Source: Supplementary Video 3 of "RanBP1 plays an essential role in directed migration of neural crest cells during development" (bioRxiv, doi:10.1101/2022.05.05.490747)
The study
The authors use cranial neural crest cells of Xenopus laevis embryos to ask whether RanBP1, an effector of the Ran nucleocytoplasmic transport pathway, has a role in their migration, and whether the polarity kinase LKB1 is involved. RanBP1 is knocked down, not fully removed, with an injected morpholino (MO).

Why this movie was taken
It is the single-cell migration assay. Neural crest explants were mechanically broken up into single cells and plated on a fibronectin-coated dish; no chemokine bead is described for this assay. Left panel: cells labelled Control-MO (standard control morpholino). Right panel: cells labelled RanBP1-MO. Embryos were injected with membrane GFP and/or nuclear RFP; images are pseudocoloured, so cyan is probably the membrane marker and magenta the nuclear marker (the colour key is not stated). Wide-field time-lapse, 20x objective, 18 °C, one picture every 5 min, 31 frames (about 150 min), played at 7 frames per second. No clock or scale bar is visible in the frames shown.

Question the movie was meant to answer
How do the shape, protrusions and movement of individual neural crest cells compare between the two conditions over time?

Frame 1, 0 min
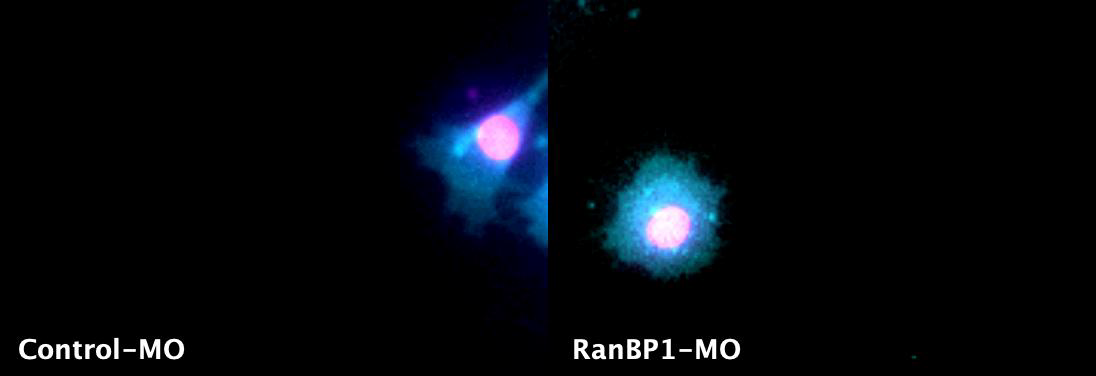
Cranial neural crest cells are migratory embryonic cells that crawl on fibronectin, which they grip through integrins. In migrating crest generally, Rac-driven actin polymerisation pushes out a lamellipodium at the front while RhoA and myosin contract the rear, and a cell moves persistently only if it keeps these domains apart. No chemokine source is described here, so a lone cell must largely build that axis itself, although contact with a neighbour can also bias it. RanBP1 helps dissociate Ran-GTP from export complexes after they leave the nucleus; knocking it down tests whether this transport supports polarity, possibly by controlling where LKB1 resides.

The control cell is already polarised: it spreads a broad, thin, lobed lamella on one side of its nucleus and draws out into a narrow process on the other, the likely front and rear, though a single frame cannot give direction. Membrane signal beside it probably belongs to a neighbour, so contact may contribute to this shape. The RanBP1-MO cell has attached and spread, so adhesion and actin protrusion still work at least in part, but it extends a short, ragged margin around nearly its whole circumference, with the nucleus only slightly off-centre and no obvious front or tail. It may lack polarity, or may simply not have polarised yet.

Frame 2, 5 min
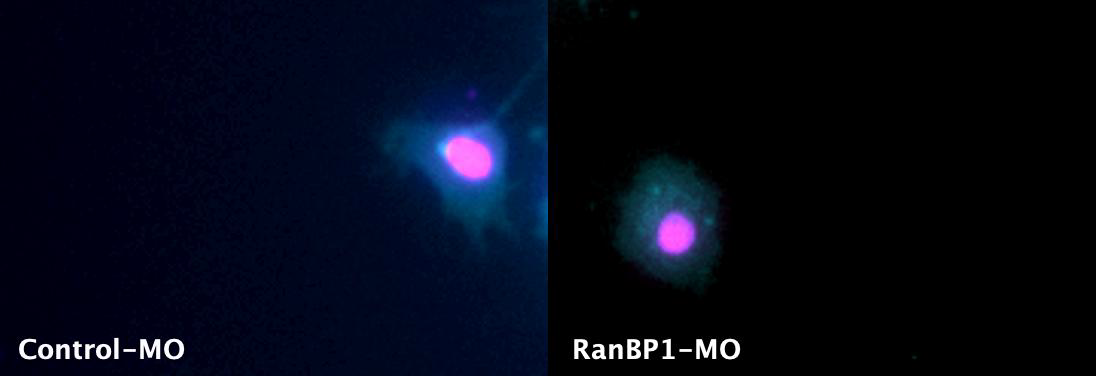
The control cell is now crawling, which settles its axis: the lobed lamella is the front and the narrow process is the tail. In 5 min its nucleus moved nearly one nuclear diameter toward the lamella, which pushed out a new lobe ahead while keeping a second one to the side. The tail thinned to a fine thread trailing behind, as expected if actomyosin pulls the rear in while a few adhesions still hold to fibronectin. The nucleus went from round to oval, probably squeezed or pulled as the cell body moved. The gap to the neighbouring membrane widened, and that neighbour's edge also drew back; this would fit contact inhibition of locomotion, though no contact is clearly resolved.

The RanBP1-MO cell barely moved: its nucleus shifted about a quarter of its diameter, and the cell stays rounded with no dominant lamella or tail. Its margin looks smoother, but the signal dimmed, so thin protrusions may simply be harder to see.

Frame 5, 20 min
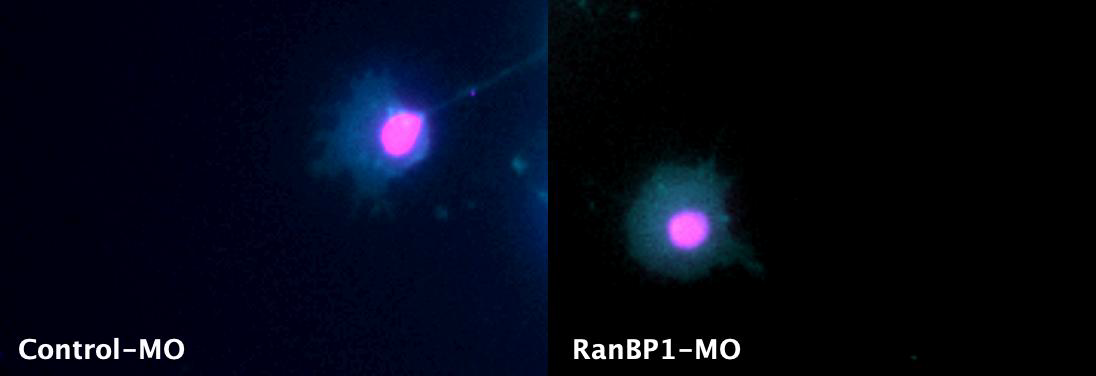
The control cell keeps its axis and consolidates it: by 10 min its side lobe is gone and one broad, ruffled lamella faces forward. Such consolidation would fit Rac-driven protrusion concentrating at the front, though Rac is not imaged here. Its nucleus advances about 1.8 diameters in steps, fast until 10 min, barely until 15, then again as the rear margin draws in close behind it. The tail thread lengthens and swings as the body leaves, as if its far end is anchored. The nucleus becomes a teardrop pointing toward the thread, probably deformed by rear contraction and tail tension.

The RanBP1-MO cell can still protrude, but does not turn protrusions into a lasting front. A pointed process appears at 10 min and is gone by 15, when short spikes emerge elsewhere; another extends by 20. They favour one side, and the nucleus drifts that way by only about a third of its diameter. This suggests weak, unstable polarity rather than blocked actin assembly.

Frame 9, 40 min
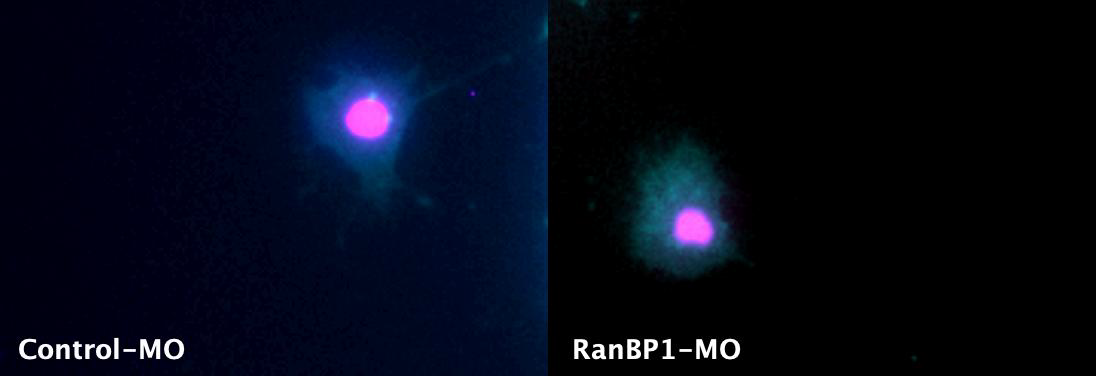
The control cell slows and partly reorganises its front, so its persistence is not absolute. Its nucleus travels about 1.7 diameters of path but ends only 0.9 from its position at 20 min. Its broad lamella shifts sideways by 25 min, then resolves into two lobes by 35, while membrane also spreads near the tail base. By 40 min one lobe has narrowed to a taper with thin fibres and the nucleus has turned away from it, while the other persists. Probably two Rac-driven protrusions compete for the front, and one is losing to contraction; the still-attached tail thread may also restrain the body.

The RanBP1-MO cell builds a protrusion that lasts: a lobe on one side grows from 25 min and is still broad at 40, making the cell pear-shaped. This softens my earlier view that it cannot sustain a front. Yet its nucleus edges toward the lobe until 35 min, then slips back by 40, becoming irregular, with almost no net travel. It slips toward a thin process on the far side, seen at 25 and again at 35–40 min. Protrusion is thus poorly coupled to body movement, perhaps because traction is weak or this process still holds the rear.

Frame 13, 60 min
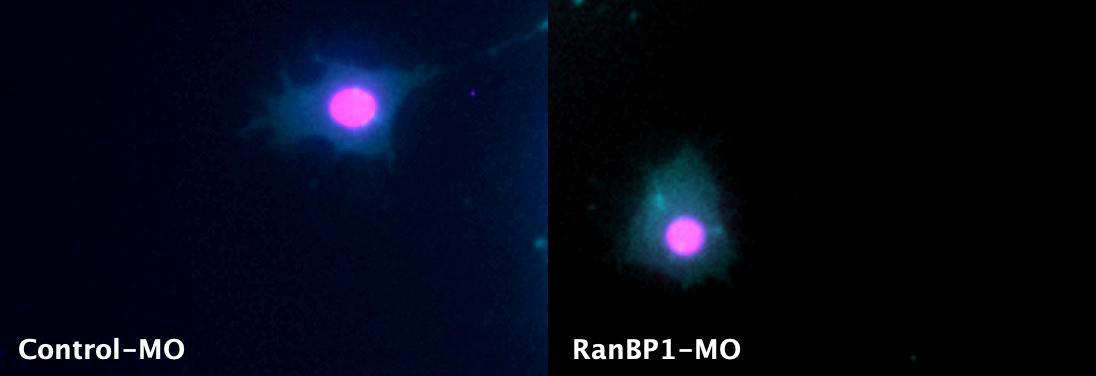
The control cell resolves the competition between its two protrusions and restores a single axis. I judged the tapering lobe to be losing too early: by 45 min the nucleus moves into its base and elongates toward it. By 50 min the nucleus swings back over half a diameter and the lobe thins to a stalk; the lobe briefly widens at 55, then retracts to a short corner by 60. Meanwhile the other lobe extends with several pointed tips, roughly opposite the tail thread, and the nucleus becomes oval along that line. Probably contraction withdraws the losing lobe while actin assembly favours the survivor. The thread persists, and net advance is under half a nuclear diameter.

The RanBP1-MO cell keeps its lobe, which narrows to a blunt cone, yet spikes form along the opposite margin and the nucleus rounds and drifts about a third of a diameter away from the lobe. This strengthens the view that protrusion does not drive body movement. A curved membrane fold beside the nucleus at 45–50 min, possibly a ruffle, shrinks to a spot.

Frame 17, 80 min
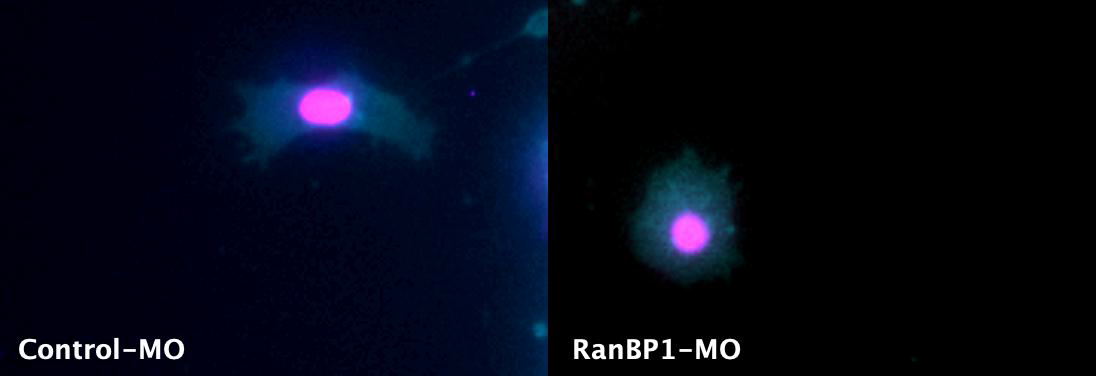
The control cell did not settle on a single axis, as I had concluded at 60 min: it becomes bipolar. By 65 min a short corner near the rear has grown into a lobe over one nuclear diameter long. It broadens, then by 75 min withdraws from its old tip, leaving faint, probable retraction fibres, and spreads opposite the front, lengthening again by 80. The original front widens into a fan, and the nucleus stretches along the line between the lobes while advancing steadily about 0.7 diameter toward that front. The concave margin linking the lobes suggests actomyosin tension between two adhesive ends. The old thread fades near the cell, so its hold may be weakening. A membrane swelling without visible nuclear signal now tapers into its far end; this could be the tail end rounding up or the edge of a neighbour.

The RanBP1-MO cell partly withdraws its cone at 65–70 min, yet is pear-shaped again by 75 and only then becomes rounder, with short spikes, by 80. As the cone re-extends, the nucleus moves about a quarter of a diameter the other way, and it wavers with little net travel. A persistent front-like side thus still does not become a working front. Curved folds reappear beside the nucleus at 65–70 min and fade by 75, so the membrane remains active.

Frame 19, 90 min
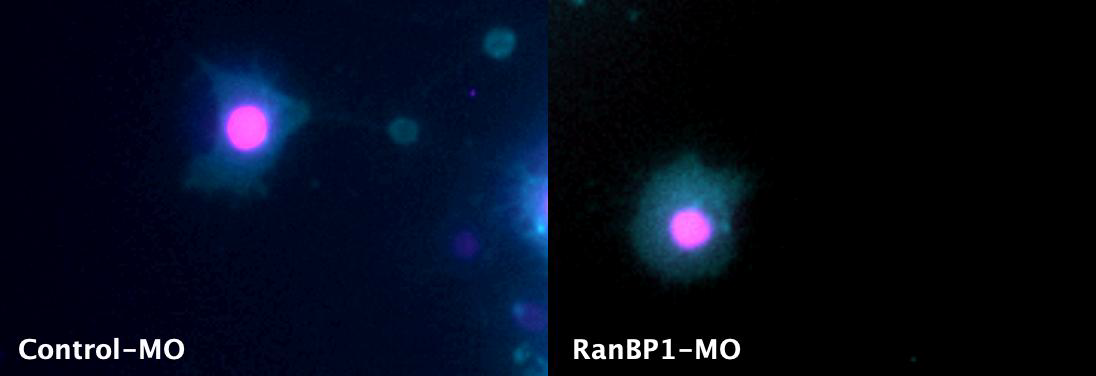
The control cell breaks out of its bipolar standoff by giving up the rear lobe. By 85 min that lobe has thinned to a stalk with a still-spread foot, and the nucleus moves about 0.7 diameter forward. By 90 min the stalk has collapsed to a short corner and the nucleus jumps about 1.25 diameters more, becoming rounder. Faster travel as the rear gives way suggests rear adhesion was limiting the body, with myosin contraction and stored tension pulling it in. A faint thread still runs from the corner to a round membrane body where the foot had been, probably the pinched or rounded-up tail end. The front now splits into a spike and a broad lobe across the travel axis, so steering is reopened.

The old thread also gives way: by 85 min it is reduced to a spot and faint fragments, and the swelling at its far end has rounded into a body without nuclear signal, shifted toward the cell by about one nuclear diameter. It resembles the body left by the foot, so it is probably an earlier tail remnant drawn in by the thread before it broke.

The RanBP1-MO cell stays rounded; it spreads one small corner while its nucleus scarcely moves.

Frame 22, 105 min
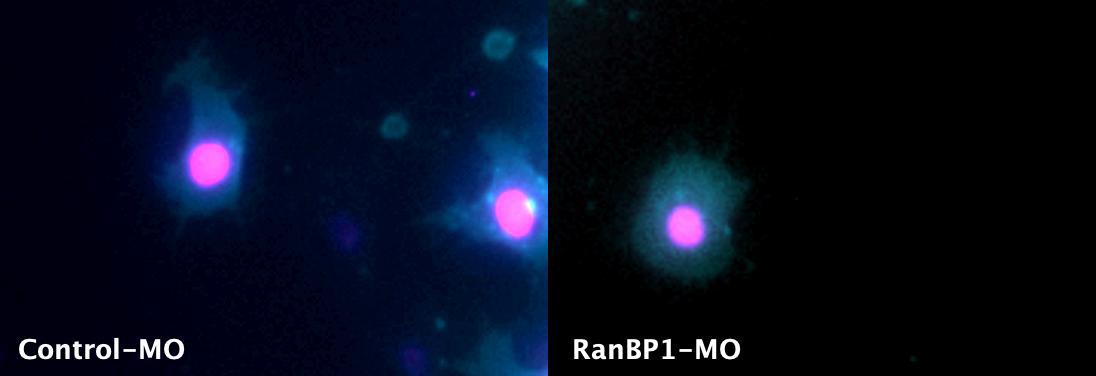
The control cell completes its rear release and turns, advancing its nucleus about 1.3 diameters at a fairly even pace. By 95 min the old rear corner has rounded in, leaving only a membrane speck where the thread ran. The round body shifts slightly toward the cell, then stops, as if a taut tether pulled it before breaking.

The two front protrusions become opposed lobes. The former spike widens, then by 105 min is longer, with a faint forked tip, while the nucleus moves away from it and into the shorter broad lobe. Length therefore does not mark the front: the long lobe is probably becoming the new tail, still gripping fibronectin, as contraction and traction carry the body the other way.

A second control cell crawls into view and extends a tapered process toward this one, without contact, so motility is not peculiar to one cell.

The RanBP1-MO cell sharpens its corner by 100 min, then blunts it, and shows fine spikes at 105; its nucleus shifts only about a tenth of a diameter.

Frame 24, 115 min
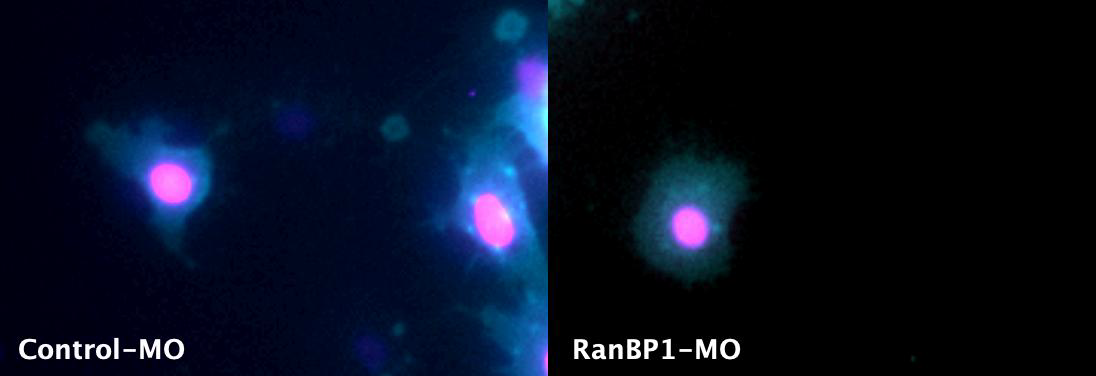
The control cell turns again by building a new front on its flank. A thin spike emerges there by 110 min and spreads into a broad, ruffled lobe by 115, as the nucleus advances about half a diameter, then about two-thirds of one, swinging toward the new lobe. The long lobe did become the rear, as proposed: it shortens to a blunt stump, then rounds in, leaving a thin, probable retraction fibre. The short lobe I took as the front narrows to a taper, so its lead was brief. Probably local actin assembly converts the spike into a lamella while contraction clears the older ends.

The second control cell advances about half a diameter but loses its tapered process and elongates across its path. More cells appear close behind it, so contact could influence its behaviour.

The RanBP1-MO cell broadens its corner into a shallow lobe, yet its nucleus again shifts only about a tenth of a diameter, supporting poor coupling of protrusion to movement.

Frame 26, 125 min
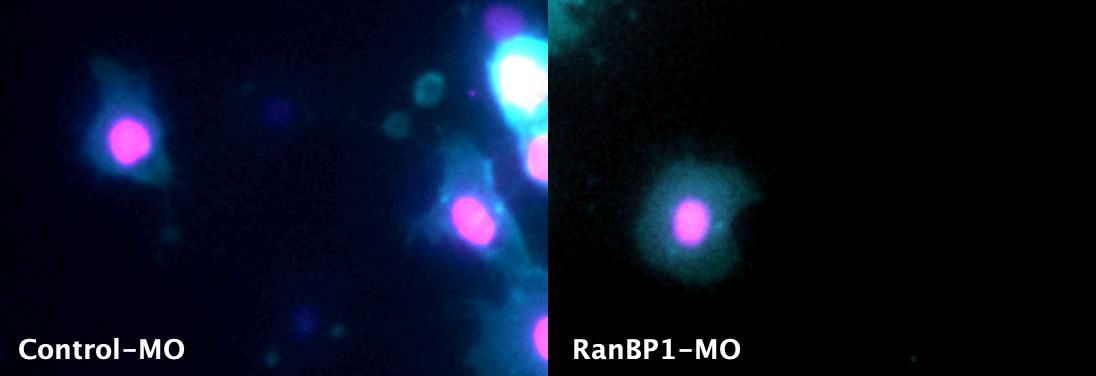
The control cell again advances fastest as it lets go of its rear. By 120 min its new flank lobe spreads into a broad lamella with fine spikes, and the opposite taper widens into a blunt, still-spread foot while the nucleus moves about 0.6 diameter. By 125 min the foot collapses to a corner trailing a fine thread to a membrane spot. The nucleus then advances about 0.9 diameter, and the front narrows to a single lobe. This repeats the 85–90 min sequence, supporting rear adhesion as the brake and, probably, myosin contraction as the release.

The second control cell moves steadily about half a diameter away from the cells behind it, spreading ahead while keeping a long process toward them. This could be contact repulsion, but contact is not resolved.

The RanBP1-MO cell sharpens its corner into a point, and the margin beside it becomes deeply concave, suggesting local tension between adhesions. Contractility is therefore probably not absent, yet the nucleus shifts only about 0.15 diameter.

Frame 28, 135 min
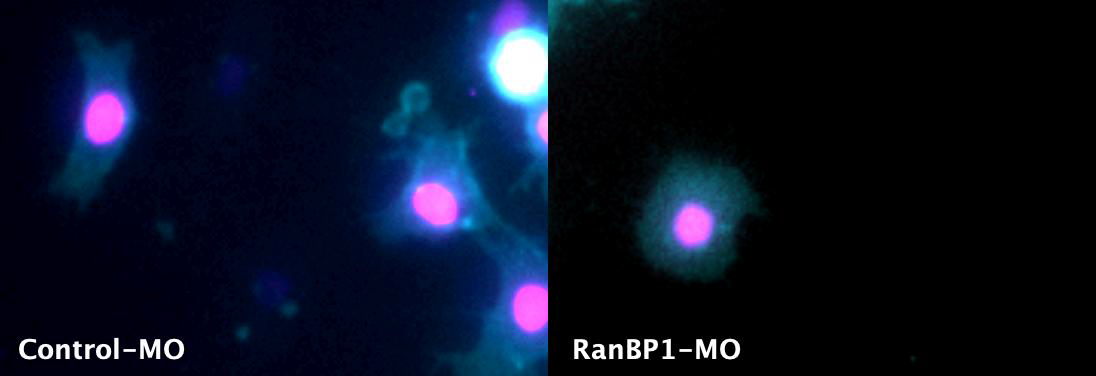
The control cell slows after its rear release because it becomes bipolar again. By 130 min the old rear corner has rounded in, leaving a membrane spot behind, and the nucleus has advanced about 0.6 diameter. Meanwhile the front forks and a lobe with a thin spike grows from the other end, beside the lost corner. By 135 min that lobe is broad and ragged, the cell is stretched between the two ends, and the nucleus moves only about 0.2 diameter. Probably the opposing lobes pull against each other through their adhesions.

The second control cell accelerates, about 0.35 then 0.6 diameter, while a splayed side process shortens to a lobe. Its rear process now appears continuous with the cell behind, which moves the same way. Following with contact makes simple repulsion less certain, though the lead cell may still be biased away.

The RanBP1-MO cell blunts its corner and partly fills the concavity, so that local tension was probably transient. Its nucleus rounds but shifts only about a tenth of a diameter.

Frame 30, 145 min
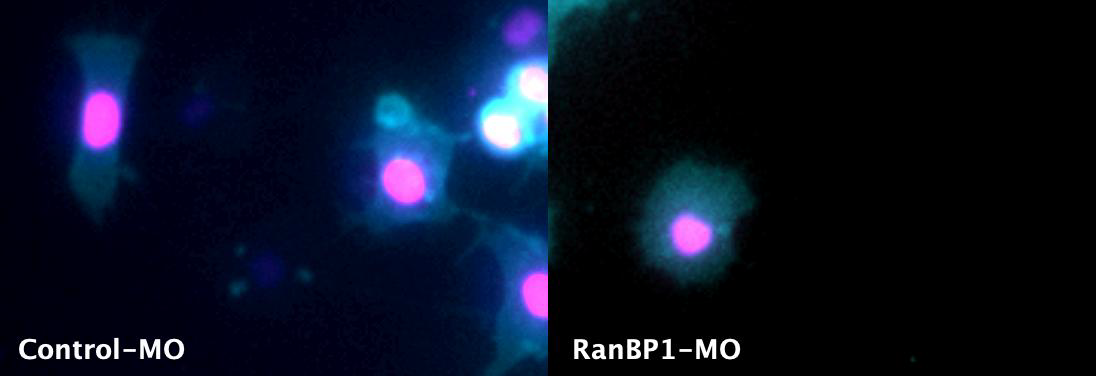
The control cell stays caught between two opposed ends. One lobe widens into a fan while the other bristles with spikes at 140 min, then tapers by 145. The nucleus travels only about a tenth of a diameter per 5 min but lengthens along that axis, as expected if the two adhesive ends pull on it. The membrane spot I said was left behind moves most of the way by 140 and lies against the cell by 145, so it was probably still tethered and is being pulled in.

The second control cell keeps advancing, about 0.4 then 0.5 diameter, as its bridge to the follower thins to a thread. The follower stalls, then shifts about 0.4 diameter sideways rather than back, so the gap widens mainly because the leader moves on. That ends the following without yet showing repulsion. By 140 min the leader's front has reached the two round, nucleus-free membrane bodies, and they become one bright ring on its edge; they may have fused, or one may have been engulfed. Nearby, a bright rounded cell gives way by 145 to two smaller round bodies, each with nuclear signal, so it has probably divided, though saturation and the edge of the view hide the sequence.

The RanBP1-MO cell rounds its corner into a broad shoulder, yet its nucleus shifts about a quarter of a diameter away from that side, again uncoupled from protrusion.

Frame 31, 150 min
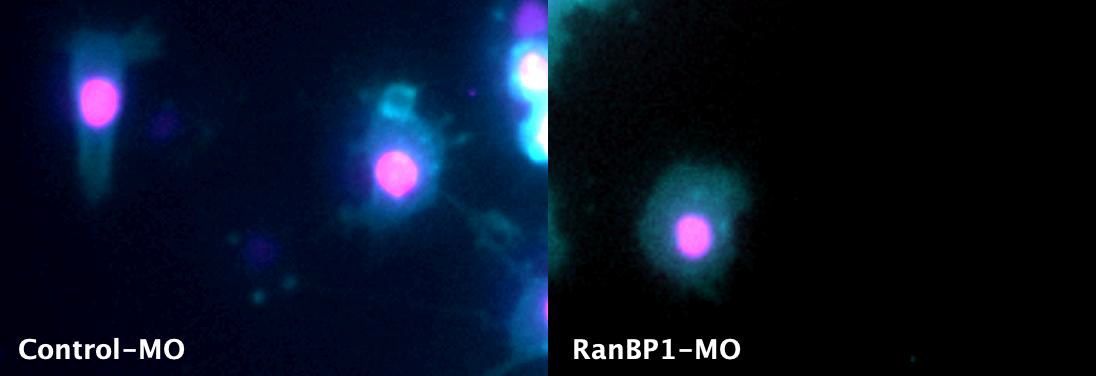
The control cell ends its second bipolar standoff by turning one lobe into a tail. That lobe thins to a narrow stalk, while the opposite fan stays spread and adds a side lobe. The nucleus moves about 0.4 diameter toward the fan and becomes rounder, so tension along the axis has probably eased. As in the two earlier releases, travel resumes as one end gives way. The membrane spot that lay against the cell can no longer be seen, so it may have been taken back into the cell.

The second control cell pulls in its angular margin and slows to about 0.25 diameter, with a round body still on its front. It leaves a short stub where a process had pointed toward the bright pair, which have moved apart from it. The follower now does back off, by at least half a nuclear diameter and nearly out of view, its front reduced to a faint patch joined to the leader by a thread. Front collapse and separation after contact fit contact inhibition of locomotion, in which colliding neural crest cells collapse protrusions and move apart (PMC4761371), with the thread as a residual link.

The RanBP1-MO cell stays rounded, with a slightly ragged margin, and its nucleus barely shifts. Across the movie this cell protrudes without sustained travel, consistent with weak polarity or traction, but LKB1 is not imaged and this is one cell.

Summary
Single neural crest cells crawl on fibronectin by protruding at one end and freeing the other, probably through Rac-driven actin assembly and myosin contraction, neither imaged here. The control cell is polarised at 0 min and advances while its tail thins to a thread. It then repeatedly rebuilds its axis: two lobes compete at 35–60 min, it becomes bipolar at 65–80 min, and its nucleus jumps forward as the rear collapses by 90 min. It turns by 115 min, releases its rear again by 125, stalls between two ends at 130–145, and moves off with a narrow tail at 150. Despite these turns its nucleus ends nearly ten diameters from its start, after a path of about 14.5. The RanBP1-MO cell attaches, spreads and protrudes, holding a lobe on one side from 25 to 75 min, partly withdrawn at 65–70, and a changing corner later. Its nucleus wavers over a path of under four diameters and ends only about 0.7 away. Its protrusions therefore do not become a working front with a releasing rear.

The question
The movie answers partly. The control cell is angular, usually with one or two large lobes and a tail, and travels far (compare 0, 40, 90, 125 and 150 min). The RanBP1-MO cell stays rounded or pear-shaped, with mostly short, brief protrusions, and stays in place in the same frames. Its lobe at 40 and 75 min and corner at 125 min show that protrusion is altered, not abolished. The contrast is clear, but only one RanBP1-MO cell is followed, and a second control cell moves only late and near neighbours. Neighbours may also have biased the first control cell early. LKB1, nuclear transport and rescue are not shown, so the mechanism stays open.

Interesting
First, rear release may limit control speed. Nuclear advance is fast as the rear collapses at 85–90 and 120–125 min and slow during the 130–145 min standoff. It is also fast at 0–10 min, when the tail thins but its thread stays attached, so full detachment is not required. I am fairly confident of this timing, less so of the cause. Imaging paxillin and myosin, with traction force microscopy and local myosin inhibition, would test it.

Second, RanBP1 loss may uncouple protrusion from body movement: the nucleus slips away from the lobe at 40, 60 and 75 min, at 40 toward a thin process on the far side. Weak traction, a failing clutch or poor rear release could explain this. Confidence is moderate, from one cell. Actin flow and traction measurements in many isolated cells, with MO-resistant RanBP1 rescue, would separate these.

Third, crest cells may shed and then collect pieces of their own tails. A round body without nuclear signal forms at the end of the old tail thread by 85 min, and another replaces the collapsed foot by 90. The second cell reaches both by 140 min, when they become one ring on its front. The spot shed at 125 min is drawn to the first cell by 145 and is not seen at 150. In other cells, vesicles formed on retraction fibres can be taken up by recipient cells (PMC7617726), though whether these bodies are of that kind is unknown. Confidence is moderate for their origin and low for uptake; differently labelled cells and confocal imaging would show their fate.

